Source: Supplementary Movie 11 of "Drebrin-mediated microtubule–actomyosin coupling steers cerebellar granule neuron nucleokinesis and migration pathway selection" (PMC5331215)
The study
The authors purify granule neurons from the cerebellum of postnatal day 7 mice, introduce DNA by nucleofection, and film the cells in culture. They ask what drebrin, a protein that binds both actin filaments and microtubule plus-end proteins, does in migrating neurons.

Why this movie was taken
It is the drebrin knockdown condition, with neurons expressing a drebrin shRNA; a separate movie shows cells with a control (luciferase) shRNA. Centrin2-Venus (green) labels the centrosome as a bright spot and also fills the cytoplasm; H2B-mCherry (red) labels the nucleus. There is a single panel. Cells were filmed by spinning disk confocal microscopy, with z-stacks about 10 µm deep; how the stacks were projected for this movie is not stated. The printed clock (hours:min:sec) runs from 00:00:00 to 01:29:53 over 46 frames, about 2 min apart. Scale bar 10 µm.

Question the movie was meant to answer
When drebrin is silenced, how do the nucleus and the centrosome move over time, and what shape does the cell have?

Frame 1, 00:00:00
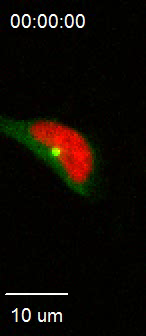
This is a cerebellar granule neuron, a small cell whose nucleus fills most of the soma, with drebrin being silenced by shRNA. In other studies of migrating granule neurons, movement is saltatory: the centrosome advances into the swelling at the base of the leading process, then the nucleus follows. Actomyosin contractility and flow in the leading process, together with microtubules and dynein linking centrosome to nucleus, are thought to supply the forces. Because drebrin binds F-actin and microtubule plus-end proteins, it could let actin forces capture or steer the microtubules that position the centrosome. The movie tests whether centrosome and nucleus still move, in order and in one direction, without normal drebrin levels.

At the start the neuron is polarised in shape: Centrin2-Venus fills a tapering process that leaves the field on one side, and a short cytoplasmic point at the opposite end of the soma. The centrosome, however, is not ahead of the nucleus in that process. It sits against the nuclear flank, in a shallow concavity of the elongated, bent H2B-mCherry-labelled nucleus. That bend could reflect local force from the centrosome and its microtubules, or simply crowding in a narrow soma. One frame cannot show whether this position is a defect or a passing phase.

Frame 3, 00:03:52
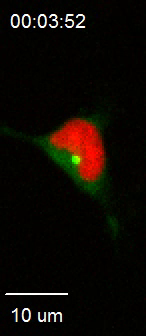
The neuron is moving its soma away from the process that looked dominant at the start. Nucleus and centrosome travel together by roughly 3 µm in under 4 minutes, so silencing drebrin has not stopped either from moving here. As they withdraw, the process behind them thins to a strand, and the near end of the nucleus pulls back further than its far side moves, leaving a shorter, more sharply bent nucleus with a blunt point toward that strand. Contraction behind the nucleus or traction from the opposite side could both do this.

The cell also shows a faint extension with a small Centrin2-Venus-filled swelling beyond the opposite end of the soma, and a weak protrusion on a third side, so its polarity may be shifting or poorly focused. The centrosome stays in the nuclear concavity, leading into neither process, which suggests that the two organelles remain coupled. Since the original process now behaves as a trailing one, the centrosome's absence from it was not by itself a sign of defect.

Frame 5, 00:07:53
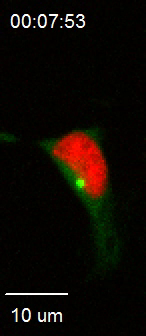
The neuron has now committed to the side opposite its original process. Centrin2-Venus-filled cytoplasm builds a broad leading process there, more than 10 µm long by 05:52, and only then does the soma make its larger step. The centrosome advances about 1 µm in the first two minutes and nearly 3 µm in the next two, with the nucleus following in the same rhythm but less far. This resembles the saltatory movement known from granule neurons, so it persists here despite the drebrin shRNA.

The centrosome gains about 1 µm on the nuclear front but remains beside the nucleus, not ahead of it. Meanwhile the nucleus straightens along the new axis and its concavity flattens, probably as pull from the front or squeezing from behind aligns it. The side protrusion shrinks, so polarity is becoming more focused. The old process shows a dark gap between the soma and its distal remnant; it may have thinned below detection, left the imaged depth, or broken.

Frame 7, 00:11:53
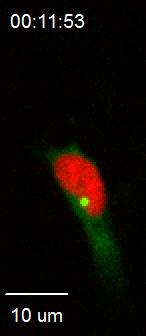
The neuron keeps translocating, now with nucleus and centrosome moving as one unit: each advances about 3 µm in four minutes. The rear of the nucleus leads in the first two minutes, making the nucleus shorter and rounder behind; the centrosome then takes the larger step (about 2 µm) as the nucleus elongates along the migration axis. Pushing by contraction at the rear, followed by forward pull, would fit this order, though the differences are small.

The centrosome gains no further ground, staying about 2.5 µm behind the nuclear front and partly overlapping it in projection. A small notch persists there, so the earlier flattening of the concavity was incomplete; close attachment or local pressure could maintain it.

Polarity sharpens further. The leading process becomes straighter and more strongly filled with Centrin2-Venus cytoplasm, its tip still inching forward, while the rear point shortens and the detached-looking remnant is no longer visible. Directed migration therefore continues without the centrosome ahead of the nucleus.

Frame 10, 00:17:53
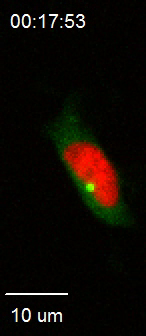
The neuron reverses its polarity. Until 13:53 it still moves forward: the centrosome advances about 2.5 µm, the nucleus somewhat less, and the nuclear front narrows as if drawn or squeezed into the leading process. Yet Centrin2-Venus-filled cytoplasm is already building up at the former rear. By 15:53 the leading process tapers and both organelles slip back about 1 µm. By 17:53 it has collapsed to a short, blunt end, while a broad, forked protrusion grows from the opposite pole.

In that last step the centrosome moves back about 3.5 µm and the nucleus just over 2 µm, so the centrosome outpaces the nucleus in both directions but never leaves its flank. Growth of the new protrusion before the retreat suggests competition between two poles, probably with lost adhesion or contraction emptying the old process. The commitment described earlier was therefore temporary. Losing drebrin may weaken stable polarity, but one cell cannot show this, since control neurons may also reverse.

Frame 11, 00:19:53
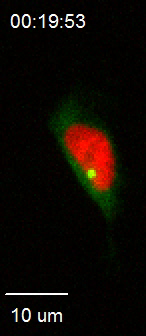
The neuron follows through on its reversal, moving its soma toward the pole that formed the forked protrusion. The nucleus advances nearly 3 µm in two minutes and the centrosome just over 2 µm, so this time the nucleus moves at least as far. The centrosome stays on the nuclear flank, now in the rear third relative to the new direction. The nucleus can therefore make a large step without the centrosome in front, which argues against a simple pull from a centrosome ahead of it.

The former leading end thins from a blunt stump to a taper with a faint trailing strand, probably a retraction fibre still attached to the substrate. The nucleus becomes broad in front and narrow behind, as contraction at the rear could produce, although forward traction on a tethered tail might do the same. The new protrusion's edge advances by only 1–2 µm and its fork becomes indistinct, so the front is still growing but the nucleus gains on it, moving mainly into cytoplasm already extended.

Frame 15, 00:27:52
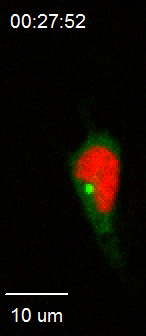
The neuron reverses again, so the move toward the forked protrusion stalled after one large step. For about four minutes nucleus and centrosome barely travel, while the nucleus bends into a comma whose deep notch holds the centrosome. By 25:52 a Centrin2-Venus-filled process, over 10 µm long, has regrown along the faint trailing strand; that strand was probably still attached and could be refilled. The opposite protrusion shrinks to a rounded cap with a thin fibre.

Movement then resumes in two beats. The centrosome advances about 2.3 µm while the nucleus moves just over 1 µm; next the nucleus moves about 2 µm and the centrosome barely 0.6 µm. This resembles the centrosome-first order known from granule neurons, yet the centrosome stays in the notch, about 4 µm behind the new nuclear front. Centrosome–nucleus coupling thus seems preserved, while stable choice of a leading pole looks weak. The narrow nuclear front suggests pulling or squeezing into the process.

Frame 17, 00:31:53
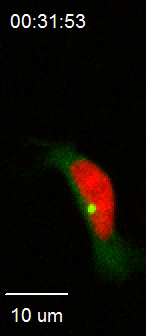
The neuron carries its soma further into the regrown process, in a steady advance rather than the two beats seen before. The nuclear front moves about 2 µm in each two-minute step, the centrosome slightly less and the nuclear rear only about 1 µm, so the nucleus stretches by about 2 µm and its deep notch opens out. A front outrunning its rear suggests forward traction against a tethered or slower rear, though squeezing in a narrowing soma could add to it. The centrosome falls to nearly 5 µm behind the front, yet keeps about the same relative place along the nucleus, as expected if it is held to the nuclear surface.

The leading process broadens into a fan of Centrin2-Venus-filled cytoplasm. Meanwhile the rear cap extends sideways into a bent process with faint, forked fibres reaching ground the cell did not occupy before. This is probably new protrusion, not just retraction, so the two poles still compete.

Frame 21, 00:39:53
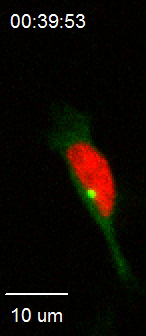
The neuron reverses a third time since it first committed to a direction, confirming that the rear protrusion was a competing pole. In the first two minutes the nuclear end facing the fan-shaped process pulls back about 2 µm, the opposite end advances 1–1.5 µm, and the centrosome moves under 0.5 µm, so the nucleus shortens. The fan stays extended as its neck thins, so the soma probably withdraws from a still-adherent process instead of being pushed by its collapse.

Over the next four minutes the nucleus nearly pauses. Centrin2-Venus-filled cytoplasm drains from the old process, leaving a tapered trailing strand, while the new front broadens and its tip probes forward, then retracts. In the last step the centrosome advances about 1.6 µm and the nucleus roughly 1 µm.

The centrosome again sits in the rear third of the nucleus, on its flank. It was left there because the nucleus slid about 1.5 µm past a nearly stationary centrosome as the direction flipped, and it has only begun to catch up in the last step. The nuclear attachment therefore seems to allow slip, and the nucleus can reverse before the centrosome reorients toward the new front; whether drebrin loss causes this needs controls.

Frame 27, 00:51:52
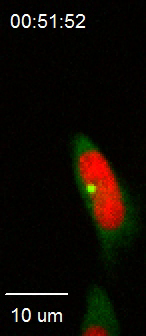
The neuron starts another advance, then begins to reverse again. From 39:53 to 43:52 the centrosome moves about 3.5 µm toward the front while the nucleus shifts little and bends around it. The centrosome thus slides along the nuclear flank from the rear third to slightly ahead of the nuclear middle, reorienting several minutes after the nucleus had reversed. The nucleus then steps about 1.5 µm while the centrosome pauses near mid-nucleus, again centrosome-first.

The advance fails, probably because its front is not sustained: the broad protrusion narrows to a spike as the centrosome approaches, then rounds to a cap. After a pause, both organelles drift back, and in the last step the nuclear front retreats about 2.5 µm and the centrosome nearly 2 µm. The trailing strand has meanwhile shortened and widened, and a faint veil of Centrin2-Venus-filled cytoplasm spreads around that pole. A second labelled cell extends to within a few micrometres of it; contact could influence this polarity, but none is resolved.

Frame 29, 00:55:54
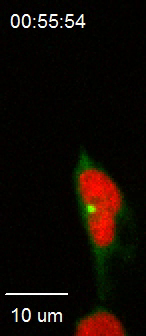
The neuron completes its reversal and moves its soma toward the pole facing the second cell. Nucleus and centrosome travel together, by a little over 2 µm in the first two minutes and under 1 µm in the next two. The centrosome stays near mid-nucleus, so neither organelle clearly leads this step.

The nucleus keeps its length but gains a notch on the flank opposite the centrosome, leaving a narrow leading lobe and a broad rear one. Probably the front half is being drawn or squeezed into the narrowing soma; an actomyosin constriction at the waist is possible, but actin is not labelled.

The old front collapses to a spike that later shortens. Ahead, the faint veil dims while Centrin2-Venus-filled cytoplasm concentrates in one thin process that lengthens by several micrometres, so polarity sharpens. The second cell's nucleus approaches as its cytoplasmic tip withdraws. A gap of about 1 µm still separates the two cells at 53:53, but by 55:54 faint Venus signal runs without a break from the thin process to the second cell, so they probably touch, although signal this close could also merge by blur.

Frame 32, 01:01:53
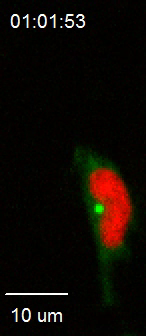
The neuron stalls between two poles instead of following through on its reversal. Nucleus and centrosome advance by only about 0.5 µm in the first two minutes, then slip back by about as much, while the soma drifts sideways by 1–2 µm.

The nucleus changes shape more than position: the notch opposite the centrosome fills out as the centrosome-side concavity deepens, leaving a crescent with the centrosome in its hollow. This weakens my suggestion of a constricting waist and fits bending better, perhaps from tension along the soma edge or pressure from the centrosome and its microtubules. A similar comma-shaped pause preceded the earlier centrosome-first move.

At the rear, the thin spike broadens into a blunt, possibly forked protrusion, so that pole is probably competing again. The opposite process still seems to touch the second cell at 57:53; a gap then opens as that cell's nucleus withdraws. The process nevertheless remains roughly 7–10 µm long and regains Centrin2-Venus-filled cytoplasm, so it does not collapse at once when its neighbour leaves. Whether it can persist alone is not yet clear.

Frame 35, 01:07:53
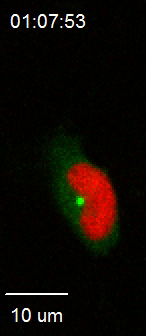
The neuron resolves its stall by giving up the process that faced the second cell. That process shortens steadily from about 9 to 2.5 µm beyond the nucleus, and it is already retracting while the centrosome stays still. The opposite pole lengthens early, then broadens into a faint, spread front, and Centrin2-Venus-filled cytoplasm widens along the centrosome side of the soma.

Only then does the soma move, mostly sideways toward that flank. The nuclear end near the new front swings about 1.5–2 µm first, while the centrosome shifts about 1 µm; then both travel roughly 2 µm together, and the crescent persists. The centrosome stays in the hollow near mid-nucleus, so this is not a centrosome-first step. Spreading of the flank probably pulls the soma over, although release of the tethered process could also let it swing.

The process retracts just after the second cell has moved away, so contact may have helped to hold it out, but the timing alone cannot show this.

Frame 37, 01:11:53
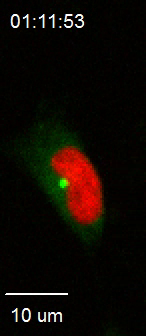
The neuron now converts its sideways shift into directed translocation toward the spread pole, carrying nucleus and centrosome roughly 3.5–4 µm in four minutes. The centrosome moves just over 2 µm and then just under 2 µm, staying near mid-nucleus in the hollow, so this is again coupled transport rather than a centrosome-first step.

The nucleus moves front-first: its leading lobe gains a little over 2 µm while the rear gains about 1.5 µm, then the rear slightly outpaces the front. Meanwhile Centrin2-Venus-filled cytoplasm opens into a broad fan with two faint corners, one continuing ahead and one reaching out on the centrosome side. At the rear, the blunt end draws out into a tail about 7 µm long whose tip lies 2–3 µm further back than before, so the tail is partly new outgrowth or a refilled retraction fibre; the tip then retracts by about 4 µm. Traction from the fan followed by release or contraction of the tail would explain the nuclear order, and the brief tail shows that the rear pole is not fully silenced.

The crescent relaxes slightly, as expected if tension along the soma aligns the nucleus. The front is broad and two-cornered, not a single tapered process, so its direction is still loosely defined.

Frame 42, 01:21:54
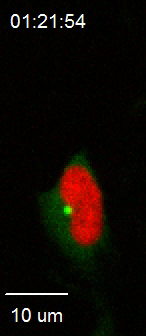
The neuron abandons the fan-shaped front and reverses again toward its former tail, on the side of the second cell. For about four minutes nucleus and centrosome stay almost still while the fan persists. The tail is already active then: it lengthens by about 1 µm at 01:13:52 and sends out a faint thin strand at 01:15:52 before its base blunts. Then the fan shrinks to a short point and a side corner as Centrin2-Venus-filled cytoplasm spreads around the opposite pole and the centrosome-side flank. The fan probably lost adhesion or contracted; its two-cornered, loosely defined shape never became a tapered leading process.

The nuclear end under the collapsing fan moves first, by nearly 1 µm, while the opposite end gains under 0.5 µm. Movement then accelerates, with the centrosome and the new nuclear front each advancing just over 2 µm in the last two minutes. This fits release or squeezing from behind, followed by coupled transport. The nucleus straightens along the axis and its hollow shallows, with the centrosome still near mid-nucleus.

The second cell extends a faint process this way again; contact might guide the reversal but is not resolved.

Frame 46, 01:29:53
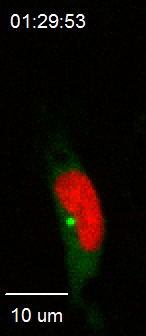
The neuron's latest reversal stalls as it becomes bipolar again. Nucleus and centrosome advance about 1 µm together in the first two minutes. The nucleus then stops while the centrosome goes another 1 µm toward the second cell, slipping along the nuclear flank but staying 4–5 µm behind the nuclear front. Ahead, Centrin2-Venus-filled cytoplasm has spread into a process roughly 9 µm long, so a developed front and an advancing centrosome still do not bring the nucleus forward. By 01:23:52 this process meets the second cell's thin process, with no gap in signal between them, so the two probably touch. The nucleus stops just afterwards; contact might restrain it, but timing alone cannot show that. Finally the centrosome slips back about 0.5 µm.

The side corner is absorbed and the leading process narrows, while the abandoned pole regrows from a short point into a faint, broad protrusion reaching nearly 10 µm at its dimmest edge. Traction from two competing poles would explain the stall and the narrower soma.

Over 90 minutes, this drebrin-silenced neuron retains motility and nucleus–centrosome association but repeatedly fails to sustain one direction. The centrosome never passes the leading edge of the nucleus in any frame. Attributing this to drebrin loss requires the control cells.

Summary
In migrating granule neurons, other work shows the centrosome advancing into the leading process before the nucleus follows, driven by actomyosin and microtubule forces (PMC4289176). This drebrin-silenced neuron stays motile but alternates between two poles. It first abandons its original process and moves the other way until 13:53, with nucleus and centrosome stepping together. It then reverses by 17:53, again by 25:52–27:52, near 33:53, near 51:52, around 01:05–01:07 and by 01:21:54. A new or refilled pole often fills with Centrin2-Venus cytoplasm before the soma follows, while the old one thins to a strand. Between runs the soma pauses, often with a bent nucleus (about 22:00–24:00 and 01:01:53). It probably touches a second cell at 55:54–57:53 and from 01:23:52. At 01:29:53 it is stalled and bipolar. The centrosome lies about 11 µm from its start, roughly the distance already reached by 13:53, so most later movement cancelled out. Competing traction and contraction probably explain this, but neither actin nor myosin was imaged.

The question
The movie answers the descriptive question clearly for one cell. Nucleus and centrosome keep moving in steps of about 1–3.5 µm, usually coupled, with repeated reversals. The centrosome stays beside the nucleus, behind its leading edge in all 46 frames, even when it moves first (27:52, 43:52). The cell is usually spindle-shaped or bipolar, with a short-lived fan, spike or taper at either end and no lasting leading process. The study's control (luciferase shRNA) movie looks different: one cell keeps a long, thin leading process, its centrosome repeatedly enters that process up to about 6 µm ahead of the nucleus, and it never reverses. The control nucleus nets about 34 µm from about 51 µm of frame-to-frame path; here it nets about 10 µm from about 53 µm. Silencing therefore goes with lost direction and a centrosome held beside the nucleus, not with lost motility. This is one cell against one, and normal granule cells can also step backward often (PMC11310688), so more cells are needed to assign the cause. Elsewhere, chick oculomotor neurons lacking drebrin fail to form leading processes or migrate (PMC3356577), which supports a role in polarity.

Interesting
First, the nuclear concavity repeatedly faces the centrosome, deepening in pauses (01:01:53) and shallowing in some runs. Similar hollows around the centrosome appear in the study's EB3M movie, but not clearly in the control, where the centrosome is often in the process. Centrosomal microtubules may press on or pull the envelope, or the centrosome may simply occupy a bend made by soma tension. The association is well supported; the cause is not. Imaging microtubules and lamin while inhibiting dynein or depolymerising microtubules would test it.

Second, a nearly abandoned process can refill: by 25:52 a process over 10 µm long regrew to about where a faint strand had ended, although that strand was almost undetectable at 23:53. Retained adhesions or microtubules could act as a memory that favours reversal. I am moderately sure of the reuse, less of the mechanism. Adhesion and microtubule markers, or laser severing of the strand, would test it.

Third, the centrosome and nucleus slip past each other. At 31:53–33:53 the nucleus slides about 1.5 µm past a nearly stationary centrosome; at 39:53–43:52 the centrosome moves from the rear third to just past mid-nucleus; and at 01:23:52–01:25:53 it advances without the nucleus. The linkage may be adjustable; in other work, loss of Nesprin-2, a nuclear-envelope LINC protein, weakens nucleus–centrosome coupling in granule cells (PMC11310688). I am fairly confident of the slip, though projection could hide depth. Three-dimensional tracking and LINC disruption would test it.

